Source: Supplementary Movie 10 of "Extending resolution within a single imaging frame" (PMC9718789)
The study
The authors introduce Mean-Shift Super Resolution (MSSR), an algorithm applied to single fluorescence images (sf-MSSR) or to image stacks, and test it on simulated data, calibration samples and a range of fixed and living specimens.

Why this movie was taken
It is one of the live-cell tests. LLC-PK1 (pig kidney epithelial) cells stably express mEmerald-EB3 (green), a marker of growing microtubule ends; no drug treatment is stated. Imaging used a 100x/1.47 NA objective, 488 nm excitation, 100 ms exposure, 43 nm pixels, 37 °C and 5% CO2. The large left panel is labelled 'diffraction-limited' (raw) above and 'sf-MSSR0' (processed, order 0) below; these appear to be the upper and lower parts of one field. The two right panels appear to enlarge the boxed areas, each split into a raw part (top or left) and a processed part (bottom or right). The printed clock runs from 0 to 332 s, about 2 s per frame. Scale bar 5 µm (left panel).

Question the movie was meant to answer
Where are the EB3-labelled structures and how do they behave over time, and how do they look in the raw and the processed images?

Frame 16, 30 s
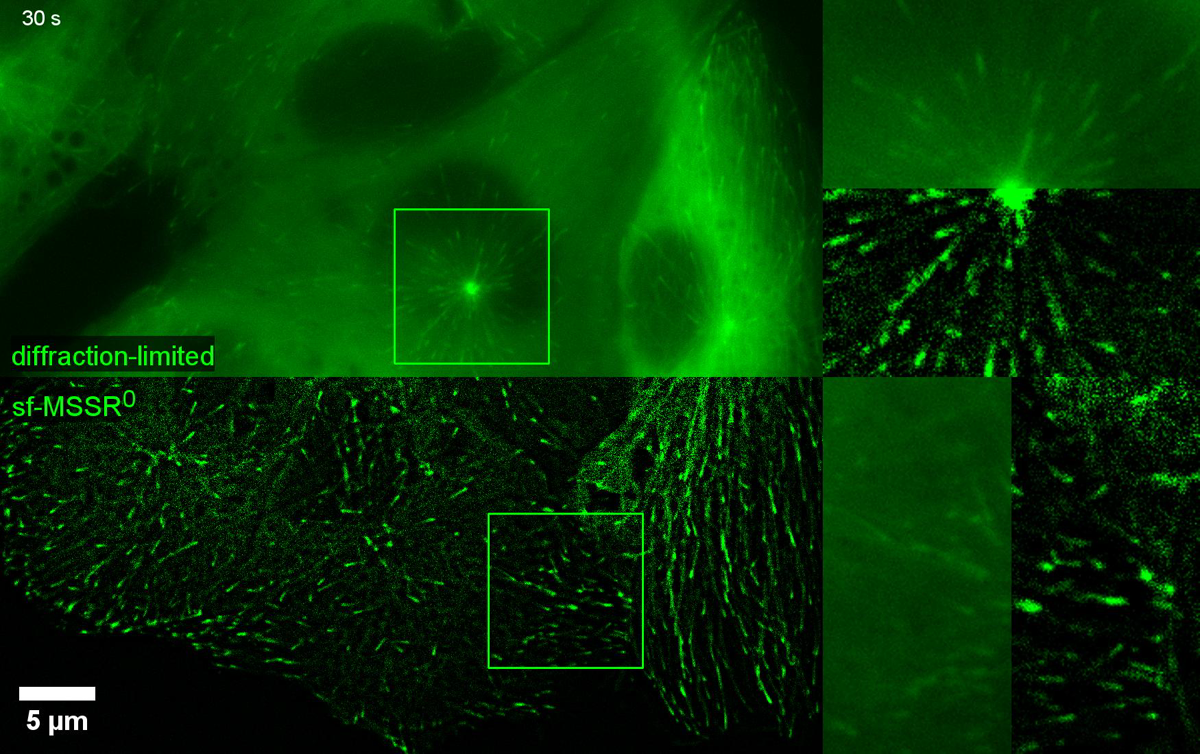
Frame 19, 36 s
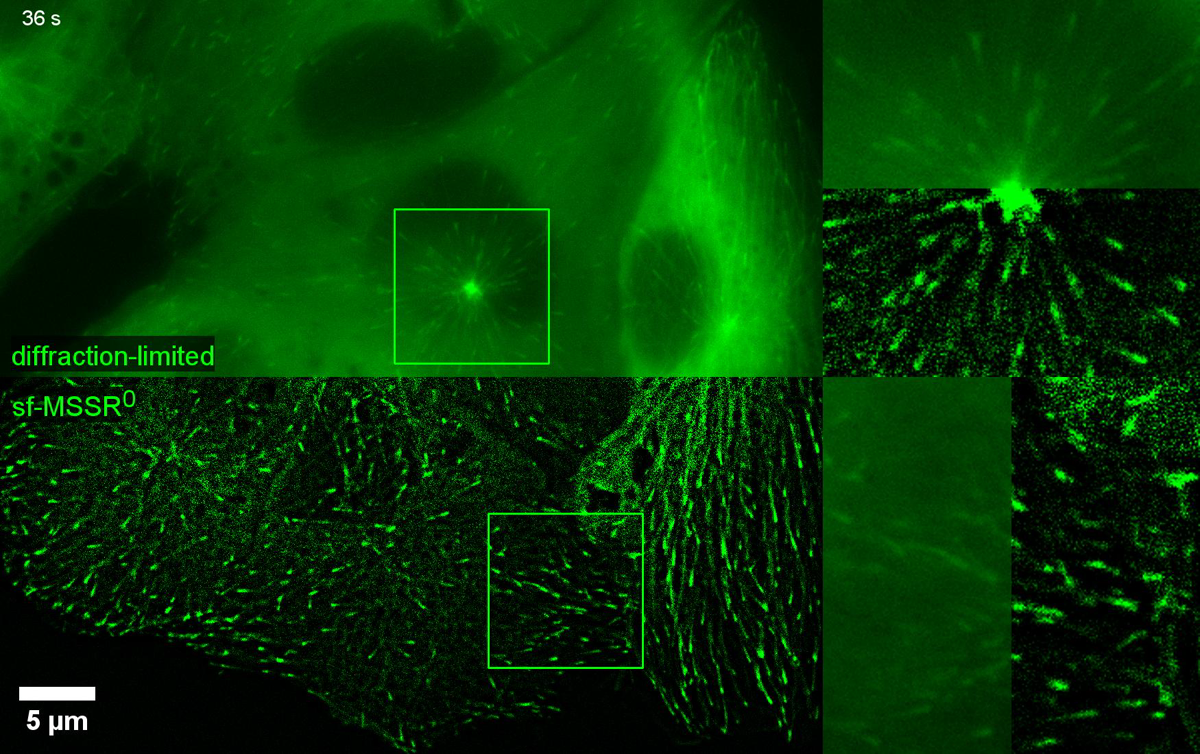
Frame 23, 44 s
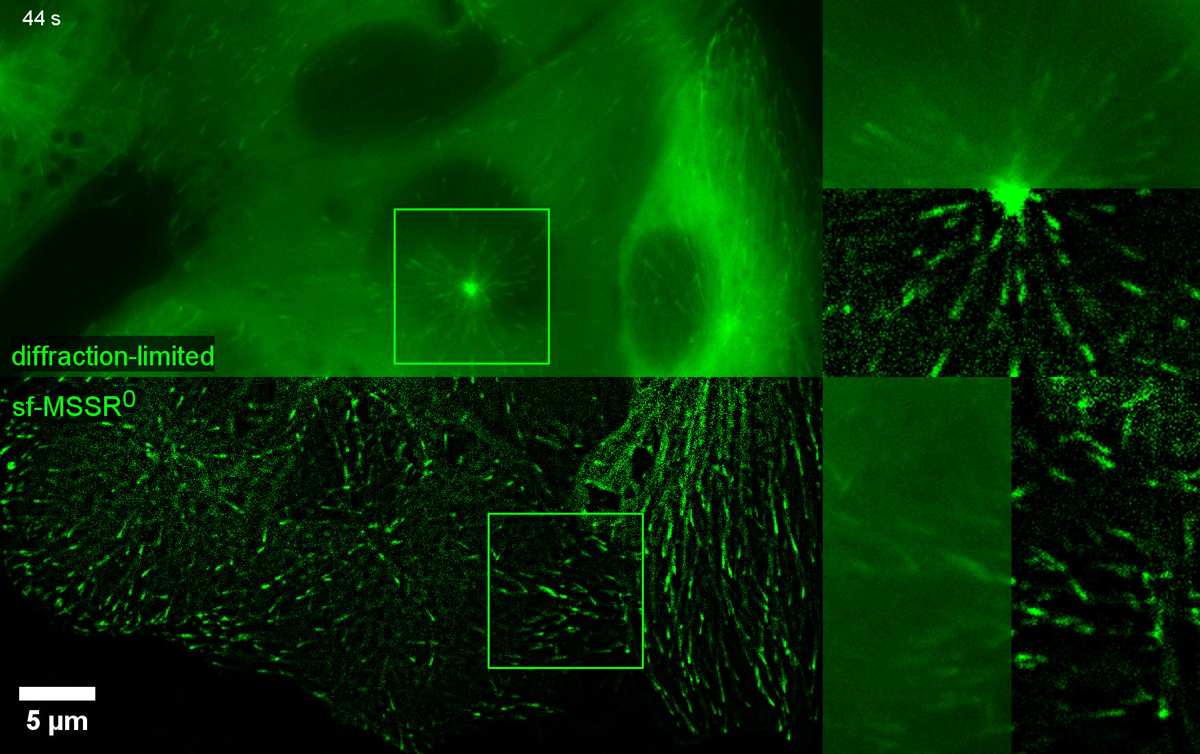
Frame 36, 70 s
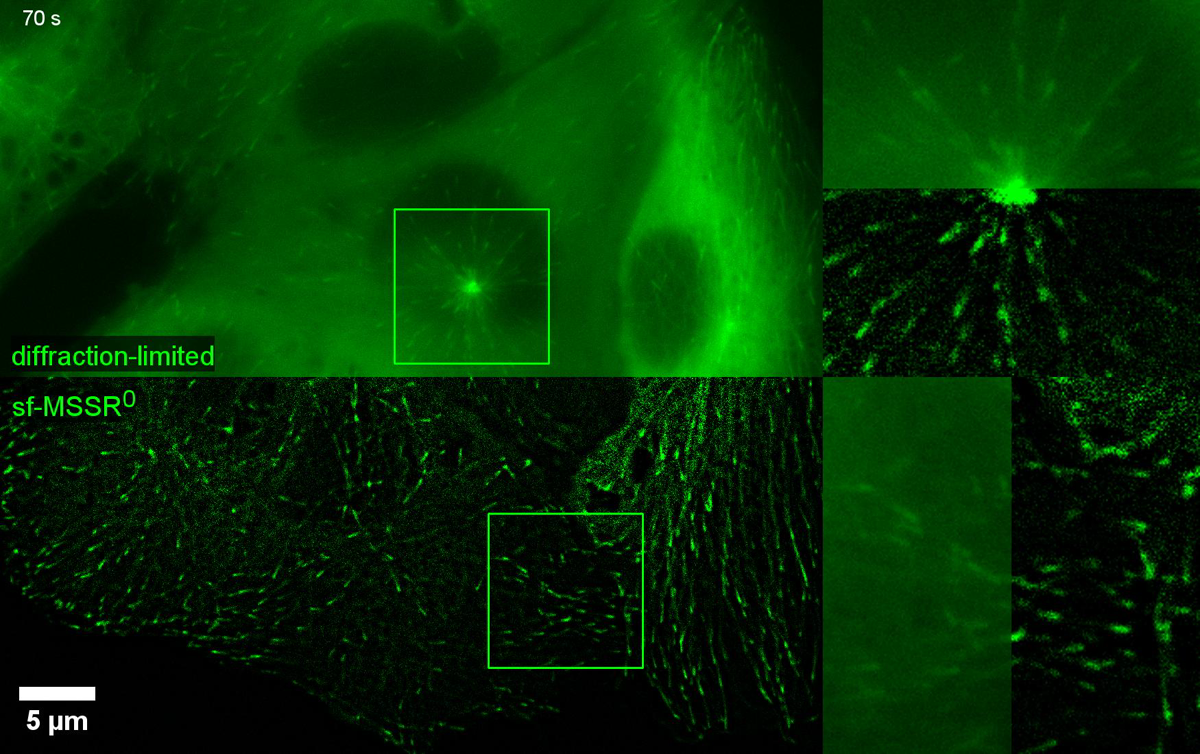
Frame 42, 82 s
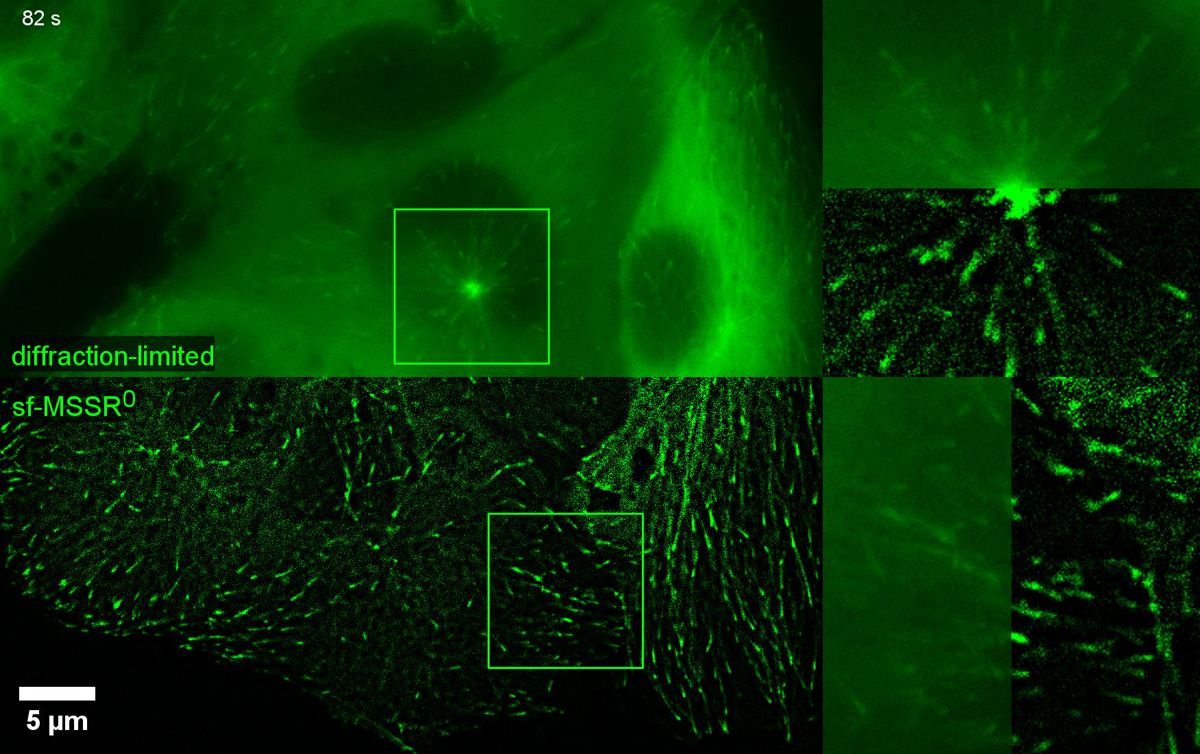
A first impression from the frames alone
Successive plus ends reuse the same radial tracks, filling long EB3 streaks that break into strings of comets. In the frames, EB3 fills streaks of about 2.5–4.5 µm from the centrosome, which then resolve into separate comets on the same line (about 30–36, 98–104, 108–116, 174–188 and 264–284 s), on several sides. From other work, EB-binding sites are short-lived, so one comet should not be this long. The inference is that new or regrowing ends follow aligned microtubules, or that several are nucleated together as a bundle. Track reuse near a centrosome could preserve a radial layout even while most individual ends are replaced.

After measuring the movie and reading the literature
Long comet streaks are mostly crowding, not reuse
Around one centrosome, long bright streaks are mostly several separate growing microtubule tips that happen to lie along one line; tips did not follow each other's paths clearly more often than crowding predicts.

The test this claim most needs, whether an older microtubule lies under each new comet, cannot be run: there is no tubulin channel and no depth. The test that could be run, repetition of paths against chance, did not support the claim.

EB3 marks only the growing end of a microtubule, so a streak several micrometres long needs explaining. The reader saw streaks turn into strings of comets and inferred that new ends reuse old paths.

The strings are seen. In 5 of 5 streaks examined, kymographs show several outward lines on one radius, in processed and raw pixels. In 4 of 5 the signal moves at comet speed; the lower streak at about 156-200 s is slower, with a partly static raw component, so a decorated or out-of-focus filament is not excluded there. The lengths were overstated: raw runs of 2.5 µm or more occur in 6 of 167 frames. The typical comet is 0.5 µm long, and the processing brings neighbours together.

Is sharing a line more than crowding? I tracked comets in raw pixels and compared same-line pairs with randomly rotated tracks. The first results favoured reuse: 129 pairs against 107 at 14-60 s (p=0.033) and none in excess later; stricter detection gave 1.57 at 14-30 s; rings agreed at 2.8-3.3 µm but not nearer. Fourteen synthetic movies without reuse never exceeded 1.11. A wider check removed that support. With three thresholds, the real ratio was 1.12-1.20, while 22 no-reuse movies, half with the movie's slow background added, ranged up to 1.25. The streak count, above the plain null, was below the null with background, although that background partly contains the real streaks. Movies with 30% exact followers averaged 1.80, so strong reuse would have been seen. A small excess remains possible, and its cause (older microtubule as guide, joint nucleation, corridor, rescue) is untested.

All this concerns one aster in one cell. A second aster, in processed data, hinted at excess with few pairs and no control. The apoptotic-cell movie has no resolved aster.

The source paper uses this aster to show contrast gain only, in Figure S37; Fig. 9 shows other samples. Its Methods and supplement disagree on the frame interval. The nearest opened paper, PMC4074188, describes the same ordinary radial emission of ends. What remains is mostly ordinary: comets crowding along radii of a dense aster.

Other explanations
1) Weak short-lived reuse (within about a minute): point estimates are always above 1 (1.12-1.20, 3 of 3 thresholds) and several earlier cuts were nominally significant, but the cuts overlap, were not corrected for number, and are within the null range. 0.35 that some excess is real; growth along an older microtubule specifically 0.1.
2) Joint nucleation as a bundle, or a corridor set by organelles or nucleus: would give the same weak excess; not separable. 0.2.
3) One microtubule decorated along its length: against it, the pattern moves in 4 of 5 streaks; the 71° streak at 156-200 s is not excluded because of its static component. 0.1 as a main cause, 0.3 for that streak.
4) Processing artefact: processed frames join neighbours and exaggerate length, but convoys are in raw pixels. 0.1 as the whole story.
5) Rescue of one shrinking microtubule: shrinkage is invisible with EB3; untested. 0.1.
Caveat on the null: the added background is a running median of the real movie, so it contains some real streak signal and its streak count is partly circular; the pair-ratio comparison does not rest on it alone, since background-free nulls reach 1.15-1.25 too.

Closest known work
PMC4074188 (passages opened) is nearest: EB1-GFP ends emerge radially from the interphase centrosome in U2OS at 28.4 per minute. Same: dense radial comet aster. Different: cell type, marker, and no path-reuse test in the passages read. Left as new here: only a bounded negative, that strong reuse (30% exact followers) is absent in one aster. PMC8606533 (passages opened): EB3 decoration time about 2 s, which supports that one comet should not fill 2.5 µm. PMC4962100 (passages opened): plus-end statistics in fibroblasts and axons, no same-line statistics in passages read. PMC6216294 (passages opened): fission yeast bundles, another system. PMC8284659 (abstract only): Eb1 and axonal bundles. Ten searches of titles and abstracts found no direct path-reuse measurement at a mammalian centrosome.

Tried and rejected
My own first conclusion, a real excess near 10% of comets, was withdrawn after a wider null test with three thresholds and added background. A pair count on 2° bins was erratic (0.43-1.86) from quantisation and discarded. A first follower control chose leaders wrongly and was replaced. Sector ranking was not used because jitter spreads beyond the sector. The first centrosome tracker caught the drawn box and was redone. Peripheral speed tracking had no motion prior and is not trusted. No repeated frames appeared in frame differences; mean level fell smoothly by about 19% and was normalised. Not run: tubulin co-imaging and volumetric imaging (not in the data); a synthetic control for the second aster.

